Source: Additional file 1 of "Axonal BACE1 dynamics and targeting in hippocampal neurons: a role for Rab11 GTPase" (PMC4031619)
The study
The authors examine where BACE1, an enzyme that cleaves amyloid precursor protein, is located and how it behaves in mouse hippocampal neurons, in brain slices and in culture.

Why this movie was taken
It shows BACE1 in living brain tissue. Acute 500 µm horizontal hippocampal slices from bigenic mice expressing BACE1-YFP (tet-off, CaMKIIα-tTA driver) were kept at 30°C and imaged by multiphoton microscopy (920 nm, 60X water objective) in the mossy fibers, the axons of dentate gyrus granule cells. Two panels, labelled Anterograde (left, magenta) and Retrograde (right, blue); anterograde means away from the dentate hilus, retrograde toward it. Slices were placed with the dentate gyrus on the left. Both colours appear to be display colours for YFP, with brighter meaning more signal. Yellow arrowheads are the authors' marks. The printed clock runs 00:00 to 01:03 (apparently min:s) over 81 frames, about 0.8 s apart; the caption says 0.8 frames/s for 4 min, so the exact interval is unsure. No scale bar is seen.

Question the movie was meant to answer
How does BACE1-YFP signal behave over time in mossy fiber axons in living tissue?

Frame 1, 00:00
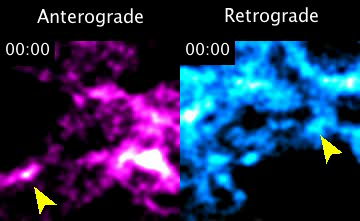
Mossy fibers are the thin, unmyelinated axons that dentate granule cells send in bundles to CA3, with large presynaptic boutons along their length. They depend on membrane proteins supplied largely from the cell body. BACE1 is one of these, a transmembrane protease that makes the first cut in APP on the route to amyloid-β, so it has to travel in membrane carriers. In axons generally, microtubules point plus-end outward, so kinesins haul cargo toward the terminals while dynein returns endosomes and spent membrane to the soma. The movie tests whether BACE1 rides this traffic in both directions in intact tissue. The YFP reports where the overexpressed fusion protein is, not whether it is cutting APP.

At the start, BACE1-YFP already fills the mossy fiber pathway unevenly. The brightest patches probably represent boutons, or several axons stacked within the optical section, and individual axons cannot be separated with confidence. Against this standing pool, the authors mark a compact, elongated BACE1 accumulation near the dentate side of the anterograde field, and a less distinct one farther from the dentate in the retrograde field. These positions would suit carriers about to set off outward and homeward, but a single frame cannot tell a moving carrier from a stationary deposit.

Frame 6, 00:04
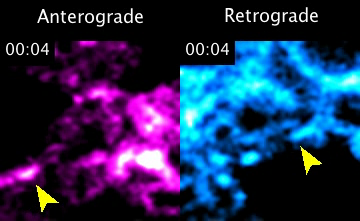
The retrograde BACE1 accumulation has begun to move toward the dentate. Its leading end advances in small, fairly even steps over about four seconds, without a clear pause. Neighbouring BACE1-rich spots keep their places, so slice drift does not explain the shift. The accumulation also becomes more distinct and stretches along its path, which would fit a tubular endosome pulled by dynein along axonal microtubules. A string of smaller carriers too close to resolve, or BACE1 redistributing within a larger compartment, could look the same. So slow and even an advance may mean that few motors are engaged or that the cargo is partly held back, but neither is visible here.

The marked anterograde accumulation barely advances, so it is paused or creeping. The brightest BACE1 patches in both fields also largely stay put, which suggests that much of the protein belongs to a resident pool, probably in boutons or stalled membrane, with only a small part in transit at any moment.

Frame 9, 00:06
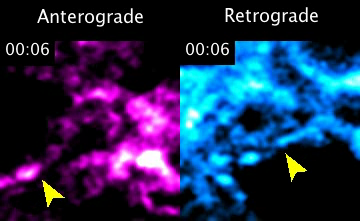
The retrograde BACE1 accumulation speeds up toward the dentate, its leading tip covering on average about twice as much ground per frame as in the first seconds. The first step is the largest and the next two are smaller, while a compact BACE1 spot just ahead, nearer the dentate, stays in place. The accumulation draws out into a longer, thinner streak and dims slightly, with its rear still joined to the BACE1-rich branch behind. That fits a membrane tubule being pulled from a larger compartment, probably by dynein at its tip. Carriers leaving in single file would look similar, and because neighbouring frames appear to be blended over about five seconds, a compact carrier that picks up speed would also smear into a streak.

The anterograde accumulation becomes more compact, and the BACE1 signal behind it thins, leaving it more distinct from the trailing strand. Its front gains very little ground, less than the shift of the authors' arrowhead. It may be separating from a BACE1-rich stretch of axon before departure, but fission cannot be resolved. The large BACE1 pools in both fields hold their positions.

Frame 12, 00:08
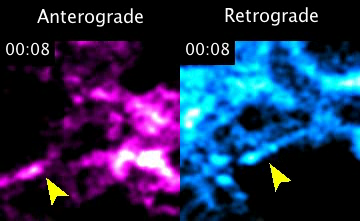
The retrograde BACE1 front closes on the stationary spot nearer the dentate. Its tip steps forward early in the interval, then stalls and condenses into a small bead, while BACE1 signal fills the gap between bead and spot. Behind it the strand thins and straightens but stays joined to the BACE1-rich branch, as a membrane tubule under tension would. Some BACE1 may be running ahead of the bead, or a tubule may be reaching the resident compartment, possibly a bouton or stalled endosome. The spot keeps its place, and contact, fusion and simple passage along a neighbouring axon cannot be told apart here.

The anterograde accumulation now stretches outward: its front creeps away from the dentate and its compact body becomes a longer streak, probably with kinesin pulling at the leading end. BACE1 signal behind it is again continuous with the trailing strand, which weakens my earlier suggestion that it was separating. The large pools remain in place.

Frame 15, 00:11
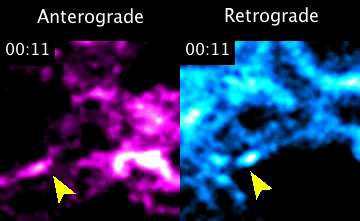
The retrograde BACE1 cargo has arrived at the stationary spot nearer the dentate. That spot brightens by about a quarter without moving, mostly in the first second or two, while the small bead on the strand fades without visibly travelling and the strand behind dims. That fits BACE1-bearing membrane flowing forward along a tubule into a resident compartment, or a carrier pausing on or beside it while its blended trail clears. A slight focus change could exaggerate the contrast, but most neighbouring spots change much less. Fusion is not shown. A dark gap still separates this spot from the next BACE1 spots toward the dentate, though its leading side begins to brighten.

The anterograde accumulation keeps creeping outward: its front and brightest part shift a little away from the dentate, still joined to the BACE1-rich strand behind. It is probably held back by a tether, opposing motors or crowding. Two lobes of the large downstream pool now form a continuous arch, perhaps local redistribution within a bouton, while the pool as a whole stays put.

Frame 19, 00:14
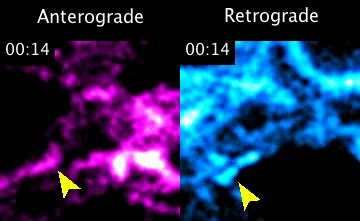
The retrograde BACE1 cargo now leaves the resident spot and moves onward to the dentate. The spot first elongates at its dentate-facing end. A thin BACE1 bridge then extends along the lower edge of the axon bundle to the next spot, which enlarges and brightens late in the interval, while the resident spot dims around a peak that barely moves. By the end the resident spot has fallen back to about its brightness before the cargo arrived. That favours a carrier that paused there, or passed over it in a neighbouring axon, over lasting delivery. A dynein-drawn tubule or a small pinched-off carrier could make the bridge. The joined signal does not prove fusion with the second spot, since a carrier arriving alongside would look the same. A third spot nearby stays separate, so the route bends past it.

The anterograde front creeps slightly outward and turns at its tip, but its body dims and spreads, so net delivery is still slow. The downstream pool separates into two lobes again, so the earlier arch was transient and is weak evidence for redistribution within a bouton.

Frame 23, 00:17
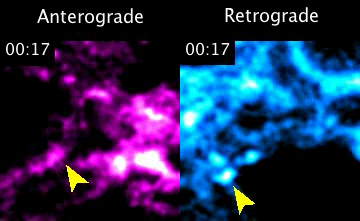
The retrograde BACE1 cargo has now gathered in the spot nearer the dentate. Over about three seconds that spot shrinks from an elongated patch into a compact, much brighter bead, mostly in the first half of the interval, while the bridge behind it thins and dims. The resident spot it came through rounds up, stays where it was and ends no brighter than before the cargo arrived, so there is no sign that cargo was left behind there. That fits a dynein-drawn tubule retracting into its leading end, a carrier that has pinched off, or a compact carrier that has stopped while its blended trail clears. A faint link persists, so scission is not shown, and the leading spot's brightening could include BACE1 moving into focus. The leading bead itself advances only slightly, so it is condensing or pausing more than travelling.

The anterograde accumulation shifts its brightest part slightly outward and becomes rounder, while the strand behind breaks into dim beads. That revives the idea of a carrier separating from its trailing membrane, although uneven focus could also fragment the strand. The large downstream pools hold position.

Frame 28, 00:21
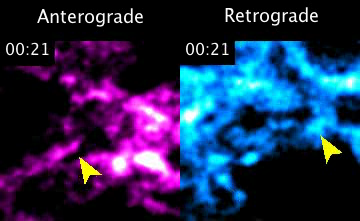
The anterograde BACE1 accumulation makes a clear outward move. Its rounded front draws out into a thin, straight streak aimed away from the dentate, gaining ground in uneven steps across most of the interval. Kinesin pulling a membrane tubule along axonal microtubules would produce this stretch-and-advance pattern, but so would a compact carrier starting to run while blended frames keep its earlier positions visible. The beads behind it rejoin into a continuous strand, which again weakens the idea that a carrier had separated. Several small carriers in file remain possible. The large downstream pools stay put.

The retrograde BACE1 bead pauses: for about three seconds it stays bright and compact without advancing, and the resident spot behind it also holds its place. Then the whole BACE1 pattern in that field changes within one frame, returning to the movie's opening pattern, and the authors' arrowhead jumps back far from the dentate. The retrograde clip has restarted, so the bead's further fate is unknown.

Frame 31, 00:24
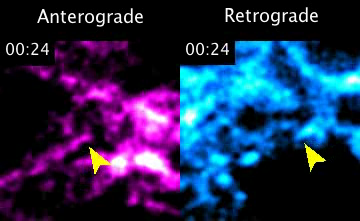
The anterograde BACE1 carrier continues outward as an extended streak. The leading tip gains ground away from the dentate, mostly mid-interval, while the streak behind it thins and dims but stays joined to the strand. This fits kinesin pulling BACE1-bearing membrane into a longer tubule, though a file of small carriers, or one compact carrier smeared by the blending of frames, would look similar. The tip is heading alongside the brightest downstream pool rather than into it, so this BACE1 is probably in a neighbouring axon or bypassing that compartment; delivery to a bouton is not shown.

In the retrograde field, a BACE1 accumulation far from the dentate sharpens and its front edges toward the dentate, while neighbouring spots hold still. These are the movie's first seconds shown again, so this is the same carrier and should not count as a second retrograde event.

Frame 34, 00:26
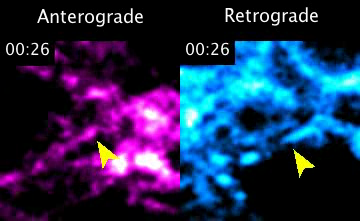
The anterograde BACE1 carrier keeps running outward along the same straight path at no less than the pace of the last few seconds. Its tip gains clear ground in each step, while the strand behind dims unevenly and its older end looks beaded. Similar breaks have closed again before, so separation is not established. BACE1 lingers at each point along this stretch for about seven seconds after the front arrives, much as a short carrier would if its image were blended over about five seconds, so a long tubule is not required. The brightest downstream pool stays in place, with no sign of delivery to it.

The retrograde field is repeating its opening passage. The accumulation's leading end first shifts a little, then takes a larger step and draws the body into a thin, tapered streak, while its rear stays joined to the BACE1-rich branch. A motor, probably dynein, pulling the tip of a membrane tubule held behind would look like this, as would a small carrier sliding out of a larger compartment. Because it is the same recording, it adds no independent support.

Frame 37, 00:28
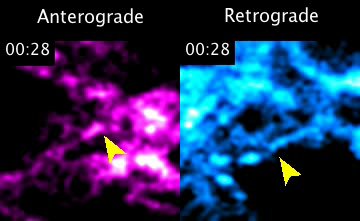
The anterograde BACE1 carrier stops its run and becomes compact. It shortens into a short body with little forward gain, as if its tail is catching up with a slowing front. That is what a retracting tubule would do, but a compact carrier that halts would look the same while its blended trail fades. The strand behind dims and breaks up, and thin strands elsewhere in that field fade too, so a focus change may contribute and separation remains unproven. The downstream pools stay put.

The retrograde field continues its repeat. The leading end advances toward the dentate with its largest step last and closes much of the gap to the stationary resident spot. BACE1 is brightest in the body at first and then near the front, while the whole streak thins and dims and its rear stays joined to the branch. Cargo is therefore shifting forward with the tip, whether membrane is flowing into a dynein-drawn tubule or a carrier is sliding along a BACE1-rich axon. It is the same event as before.

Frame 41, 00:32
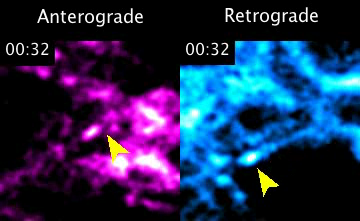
The anterograde BACE1 carrier pauses and condenses: it brightens into a short rod with no forward gain, while the strand behind fades almost completely. Tail retraction or separation fits better now that the carrier brightens as other thin strands dim, though focus could still contribute, and a halted compact carrier would also brighten as blended frames come to show only its resting place.

The retrograde field repeats the cargo's arrival at the stationary spot nearer the dentate. The streak's tip bridges the gap within about a second. The spot then brightens strongly without moving, mostly in the next two seconds, while the small bead left on the strand fades late. BACE1 membrane may be flowing along a dynein-drawn tubule into a resident compartment, perhaps a bouton endosome. A carrier stopping beside it or lying over it would look the same, so neither unloading nor fusion is shown.

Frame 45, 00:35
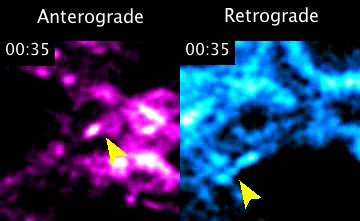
The anterograde BACE1 carrier stays paused as a bright, compact rod, shifting outward only slightly. Almost no strand reconnects behind it, which favours a discrete carrier, although nearby thin axons also remain faint.

The retrograde field repeats the cargo's departure from the resident spot toward the dentate. The spot's dentate-facing end stretches while its peak stays nearly in place and dims. In the last second or two a thin bridge reaches the next spot along the bundle's edge, which enlarges. Brightening on arrival and dimming toward its earlier level on departure suits a carrier passing over or through the resident compartment better than lasting delivery. Dynein drawing a tubule from a paused endosome would look similar, and the joined signal does not show fusion with the next spot. This is the onward move of 00:14 shown again, not a second one.

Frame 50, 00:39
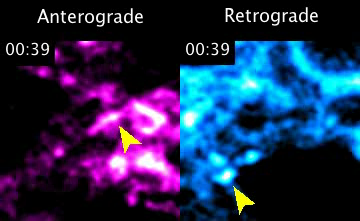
The anterograde BACE1 carrier ends its pause and pushes outward again, appearing to stretch. Its front draws the compact rod into a streak roughly twice as long, with most of the gain in the middle of the interval, while its rear moves much less. The rod dims as it lengthens, and the brightest BACE1 then shifts from rear to front, as if membrane first spreads into a kinesin-drawn tubule and then flows toward its tip. A discrete carrier moving on while blended frames still show its resting place would give the same sequence, so the lagging rear does not decide between them. The front now nears the upper edge of the large downstream pool, so my earlier view that it was passing alongside is less secure; entry is still not shown.

The retrograde BACE1 condenses into a bright bead nearer the dentate while the bridge thins and the resident spot it passed stays put. This is the passage of 00:17 shown again.

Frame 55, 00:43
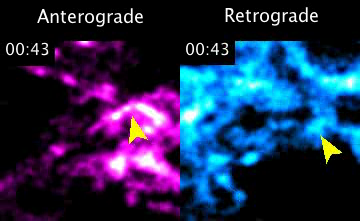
The anterograde BACE1 carrier has now reached the large downstream pool. Its front extends outward steadily over about four seconds, and a thin bridge closes the gap, so carrier and upper limb of the pool form one continuous arch. A bright spot remains in the streak behind the bridge while the older tail dims. Kinesin may be drawing out a leading tubule before most of the cargo follows, or several small carriers may be moving in file. If the pool is a mossy fiber bouton, this could be the start of delivery, but an axon crossing over it at this resolution would look the same. My earlier idea that the carrier bypasses the pool is weaker now, though fusion is not shown.

The retrograde BACE1 bead stays bright and stationary for about three seconds, then the whole field resets within one frame to its opening pattern. The same reset came about 21 seconds earlier, so the retrograde clip is looping and these repeats represent a single transport event.

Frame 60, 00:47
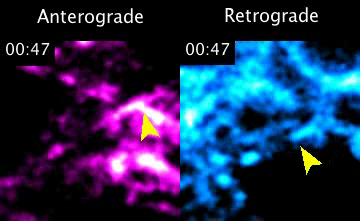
The anterograde BACE1 cargo now moves forward into the arch it had opened toward the downstream pool. The bright spot left in the trailing streak fades over about four seconds, while the apex of the arch thickens and brightens and becomes continuous with the pool's upper limb, mostly late in the interval. Signal also climbs at the limb's outer end, near the edge of the field, so some BACE1 is probably already passing outward along the limb. This order fits a kinesin-drawn leading tubule followed by its membrane, or small carriers arriving one after another. The carrier can no longer be told from BACE1 already in the limb, so it may be entering a bouton, stopping beside it or passing over it in another axon. The pool's lower lobes show no sustained brightening that would indicate cargo spreading through it.

The retrograde BACE1 accumulation sharpens, advances toward the dentate in small, even steps and lengthens into a streak with its rear still attached. This is the opening passage shown a third time and adds no independent event.

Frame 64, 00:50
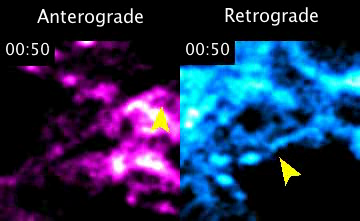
The anterograde BACE1 cargo has blended into the upper limb of the downstream pool and can no longer be followed as a separate carrier. The tail on the dentate side of the arch shortens and fades over about three seconds, while the limb broadens and its outer end, near the edge of the field, keeps brightening. BACE1 is therefore still shifting outward along the limb, as if kinesin were hauling it past the arch with its tail drawn in behind. The broadening could mean that cargo is spreading within a bouton, but the lower lobes do not rise above their earlier brightness. The authors' mark also covers part of the limb, so passage over the pool in another axon remains possible.

The retrograde accumulation again draws out toward the dentate, with one early step, a brief slowing, then further gains late. The streak thins and dims, its rear remains attached, and the resident spot ahead holds still. This is the same event looping.

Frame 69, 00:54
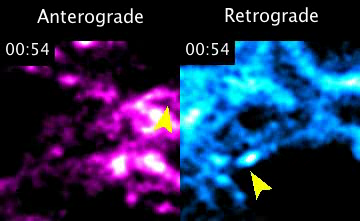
The anterograde BACE1 cargo keeps moving outward within the upper limb of the downstream pool. The limb's dentate-side apex dims and thins over about three seconds, while the brightest BACE1 gathers farther out beside the authors' mark. Cargo that had simply been delivered and was spreading through a bouton should even out, so this outward shift fits a carrier still being hauled, probably by kinesin, through or over the pool. The mark hides part of the limb, however, and unmarked BACE1 in the lower lobe also condenses, so local rearrangement or a focus change could contribute.

The retrograde cargo again bridges to the spot nearer the dentate within about a second. The spot brightens in place over the next two, while the bead on the strand fades and the strand behind dims. The same order appeared in both earlier passes, so this is almost certainly the looped event and does not settle whether cargo enters the spot or pauses over it.

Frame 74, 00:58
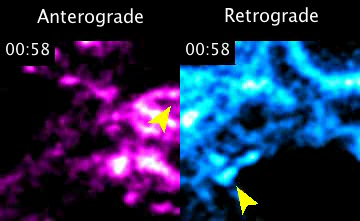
The anterograde BACE1 cargo probably keeps travelling outward, but there are now two possible routes over the pool. The outer arch brightens and thickens as far as the edge of the field, mostly in the last two seconds, while the dark gap beneath it clears. The patch I took as the carrier in the last note spreads into a strand below the arch without clearly dimming, and this strand continues as a bright stretch on the outer side of the authors' mark. The mark now points toward the arch, so the patch may have been resident BACE1, or the cargo may have gone along the lower strand instead. Two parallel strands favour separate axons, or one passing over a bouton, over cargo spreading inside a single compartment, although a focus change could also sharpen them.

The retrograde BACE1 again passes from its paused spot to the next one toward the dentate. The bridge forms within about two seconds, then the receiving spot swells and brightens as the donor dims without moving. This is the looped event again. The order shows forward transfer, but not whether a tubule or a pinched-off carrier delivers it.

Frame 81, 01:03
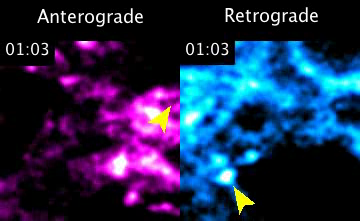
The anterograde BACE1 pattern no longer shows a carrier moving clearly outward. Over about four seconds the outer arch breaks up and dims, the gap beneath it fills, and BACE1 becomes brightest in a broad patch on the dentate side of the authors' mark, which does not move. The carrier may have left the field or focal plane, or its membrane may be mixing with a resident bouton pool. Because the two strands have merged again, my argument last time for separate axons is weaker, and the carrier's fate remains open.

The retrograde BACE1 again condenses nearer the dentate: the receiving spot tightens and brightens, mostly in the first two to three seconds, then holds nearly still while the bridge thins and the donor bead rounds up in place. This repeats the earlier passes, so it is almost certainly the same event looping. The movie therefore supports intermittent movement of BACE1 membrane both ways against a larger, mostly stationary pool, but rests on one tracked example per direction.

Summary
Dentate granule cells supply their mossy fibers with membrane proteins over long distances. In axons generally, kinesin hauls cargo outward along microtubules and dynein brings it back; here the motors are inferred. BACE1-YFP forms a large, mostly stationary pool with a small mobile fraction moving through it. The pool is probably in boutons or stalled membrane: in fixed mouse brain, endogenous BACE1 concentrates in large mossy fiber terminals, on vesicles that are likely endosomes (PMC3753469).

The anterograde accumulation is nearly still for the first seven seconds, then creeps outward, runs in earnest from about 00:20 to 00:28 and pauses as a compact rod until 00:35. It moves again by 00:39 and joins an arch of BACE1 at the downstream pool by 00:43. BACE1 then shifts outward along the pool toward the field edge, and the carrier's fate is open at 01:03.

The retrograde accumulation advances slowly toward the dentate from the start, speeds up after 00:04 and reaches a stationary spot near 00:08. That spot brightens, then falls back to its starting level as signal passes onward around 00:14 and condenses in the next spot by 00:17. The retrograde clip restarts near 00:21 and 00:43; the later passes are the same frames replayed.

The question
The movie answers the question partly. BACE1-YFP moves intermittently in both directions in mossy fiber axons of living tissue, while most of the signal stays in place. The anterograde frames at 00:00, 00:14, 00:28 and 00:43 show outward progress. The retrograde frames at 00:00, 00:08, 00:14 and 00:17 show movement toward the dentate.

Only one tracked example per direction is shown, probably chosen by the authors. The movie cannot give the mobile fraction, identify the carriers, or show delivery, fusion or APP cleavage. Durations follow the printed clock and would be longer if the captioned rate is the true one. Overexpression may also alter trafficking.

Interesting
BACE1 cargo alternates between stretched and compact forms (anterograde 00:21 to 00:39; retrograde 00:06 to 00:17). This could mean motors drawing out membrane tubules, or small carriers in file. But neighbouring frames appear to be blended over about five seconds, so a compact carrier that runs and stops would also look stretched and then condensed. The retrograde strand near the branch lingers longer than that, so blending may not explain it all. Unaveraged frames, or faster super-resolution imaging in cultured neurons with acute kinesin or dynein inhibition, could separate these.

Retrograde signal brightens at one stationary spot and then the next (00:08 to 00:17). The first spot ends no brighter than it began, so the cargo probably paused at it or passed over it rather than staying. The second spot is still bright when the clip ends. Whether either spot exchanges BACE1 with the carrier is unknown. Photoactivated BACE1 with Rab5, Rab7 or Rab11 markers, followed by correlative electron microscopy, would test it.

The retrograde cargo crosses a similar part of its field in roughly half the time, partly because the anterograde one pauses at the start and again from 00:28 to 00:35. In mouse thalamocortical axons in vivo, LAMP1-, RAB7- and NPY-tagged organelles instead move faster outward than back (PMC9718525), so the difference here may be chance. Confidence is very low without a scale bar. Calibrated kymographs of many carriers would settle it.

